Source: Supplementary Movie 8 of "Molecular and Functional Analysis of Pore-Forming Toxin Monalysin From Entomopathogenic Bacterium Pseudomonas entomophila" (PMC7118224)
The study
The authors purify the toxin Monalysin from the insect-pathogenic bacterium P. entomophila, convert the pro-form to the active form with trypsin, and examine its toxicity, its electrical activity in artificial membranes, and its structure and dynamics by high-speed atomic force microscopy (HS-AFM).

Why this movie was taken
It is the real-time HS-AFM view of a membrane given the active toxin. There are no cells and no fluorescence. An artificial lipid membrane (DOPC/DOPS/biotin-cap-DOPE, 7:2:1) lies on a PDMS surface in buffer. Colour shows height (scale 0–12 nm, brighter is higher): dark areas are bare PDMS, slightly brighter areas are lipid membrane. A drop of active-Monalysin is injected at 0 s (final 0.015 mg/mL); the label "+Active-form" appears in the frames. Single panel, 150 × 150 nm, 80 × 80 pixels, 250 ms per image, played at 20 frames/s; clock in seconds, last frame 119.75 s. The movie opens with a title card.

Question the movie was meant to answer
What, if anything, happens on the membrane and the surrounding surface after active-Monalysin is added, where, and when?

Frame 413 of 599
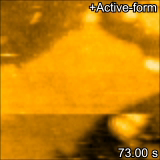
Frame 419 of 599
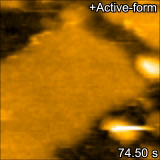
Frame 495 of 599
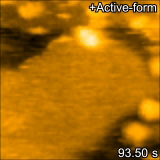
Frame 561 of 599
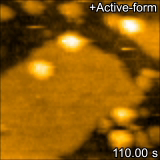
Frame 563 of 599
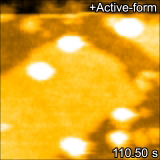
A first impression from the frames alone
Lasting tall particles reach the lipid rim about 30 s before the sheet proper, and two enter the sheet from its border and then stop. Seen: the sheet carries no tall object at 43.00 s. Lasting objects arrive on the flank at 72.75 s and at the apex at 75.75 s. Only at 107.00 s does one land at the upper border and slide about 11 nm into the sheet before holding its distance from the apex object. A second leaves the lower border at 111.00 s and lies inside by 111.25 s. Knowledge: exposed bilayer edges have strained, loosely packed lipid that can ease entry of amphipathic segments. Inference: receptor-free Monalysin may use the rim as its port of entry and then become anchored, by insertion, clustering or substrate pinning. Tip pushing and chance with few events remain possible.

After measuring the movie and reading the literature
Toxin lands near membrane edge, two move inward
In this one movie four toxin particles settled on a small artificial membrane, two of them right at its edge before moving roughly 10–20 nm inward and then staying still; a preference for edges is already published, these four landings alone do not prove it, and nothing here shows why the particles moved or stopped.

The rim-entry idea is not proved by this movie. It would need a landing pattern beyond chance, lipid controls without active toxin, several tapping forces and a readout of insertion. The first was tested and does not exclude chance; the controls are not among the supplied movies; the brightness readout showed nothing clear.

What is seen: tall particles collect on bare PDMS from about 52 s, beside the right flank at 72.75 s and near the apex at 75.75 s. No new tall object appears deep in the sheet before 107 s. I followed four landings on the sheet, after registering frames on the sheet because the stage drifts. Measured against the rim as it was just before each arrival, two of four begin within about 5 nm of it: P2 at 107.00 s and P3 at 110.50 s. The apex object lies 12–17 nm in, at the base of a lipid neck, and P3's partner first shows about 15 nm inside at 113.75 s. Flank particles come and go.

P2 moves inward by about 11 nm in two stages, the second near 111.5 s, and from 113 s its jitter (2.1 nm per frame) equals that of a control pair (2.4 nm). So 'slide then stop' holds only with a second step. P3 runs about 37 nm, nearly all along the fast scan axis, partly as a streak and then cut by the frame bottom, and ends about 20 nm from the rim. A fit to the rim in its arrival frames already gives 15–17 nm, so its inward gain may be as small as 4 nm.

Two of four landings within 5 nm of the rim could arise by chance perhaps one time in five to ten. The support for edge preference is the paper itself: its text, Fig. 6E and Fig. 7 state and draw preferential insertion at edges and curved membrane, and Fig. 6A arrows these same four landings. Video_10 shows molecules around a liposome's periphery, but no arrivals. The image of Supplementary Fig. 9 could not be opened; only its legend was read.

I therefore give edge-favoured binding about even odds as the explanation for this movie, with tip displacement a serious rival for the moves and plain waiting time for the 30 s lag. What the paper does not describe is inward movement followed by rest, in two particles. Its cause, and whether rest means insertion, are untested.

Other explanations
1) Tip displacement (about 0.35 as main cause of the moves). FOR: P3's movement is almost all along the fast scan axis, with a streak (f565); P2's arrival is also a streak (f548); tapping force is unknown. AGAINST: P2's first move (f549–550) is 6.6 nm along the slow axis with 0.7 nm along the fast one, and its later fast-axis moves are opposite to P3's; both then stay still under continued scanning.
2) Chance landing plus lateral diffusion (about 0.3 for the spatial pattern in this movie alone). FOR: n=4, 2 not at the rim by pre-arrival outline. AGAINST: Fig. 6E, which is independent of this movie.
3) Waiting time for the roughly 30 s lag (about 0.5 for the lag). FOR: single events, no usable image from 0.5 s until the scan recovers at about 38 s, particles still accumulating everywhere at the end.
4) Drift or registration artefact. Unlikely for P2's net move (control pair), but single-frame positions in f567–573 and P3's clipped frames are unreliable.
5) The doublet grows by particle–particle association instead of rim entry. Possible: the partner appears beside P3 with no seen approach.
6) P2 is the flank particle moved by the tip, since the flank object vanishes as P2 appears. Unlikely: P2's streak and the flank object are both in f548.

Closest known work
Nearest, opened: PMC7118224 (source). Same data; reports edge-preferred insertion and marks these four landings. What is left as new: two inward moves followed by immobility (n=2), opposite in direction to the authors' inference that molecules migrate toward curved sites.
PMC12735085 (Pep-1 on bilayer patches; passages opened): edge-first attack attributed to loose packing at patch boundaries, and it cites the same for PG-1. Differs: a peptide that erodes edges, no single-particle motion.
PMC9884259 (streptolysin O by HS-AFM; passages opened): prepores diffuse faster than pores, a parallel for move-then-stop. Differs: another toxin, with a height drop, and no rim role in the passages read.
Abstract only: PMC7368039 (carbon nanotube porins diffusing in supported bilayers) and PMC4841516 (listeriolysin O, line action).

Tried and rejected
Withdrawn: '3 of 3 landings touch the rim' and its chance value (a check contradicts it). Rim distance of P3 in its own arrival frames (15.4–17.5 nm) goes against a long inward slide; kept as a stated conflict. Zone counts of tall objects do not help: the ±12 nm band takes in neighbouring PDMS particles and the threshold misses lower PDMS objects, so no rate per area could be obtained. Brightness of P2 relative to the sheet: no stepwise fall at the stop, scale uncalibrated and saturating. Interior screen also catches a faint landmark and z-jump frames. Registration is poorer in a set of frames including 485–495 and 531–539; no claim rests on them.

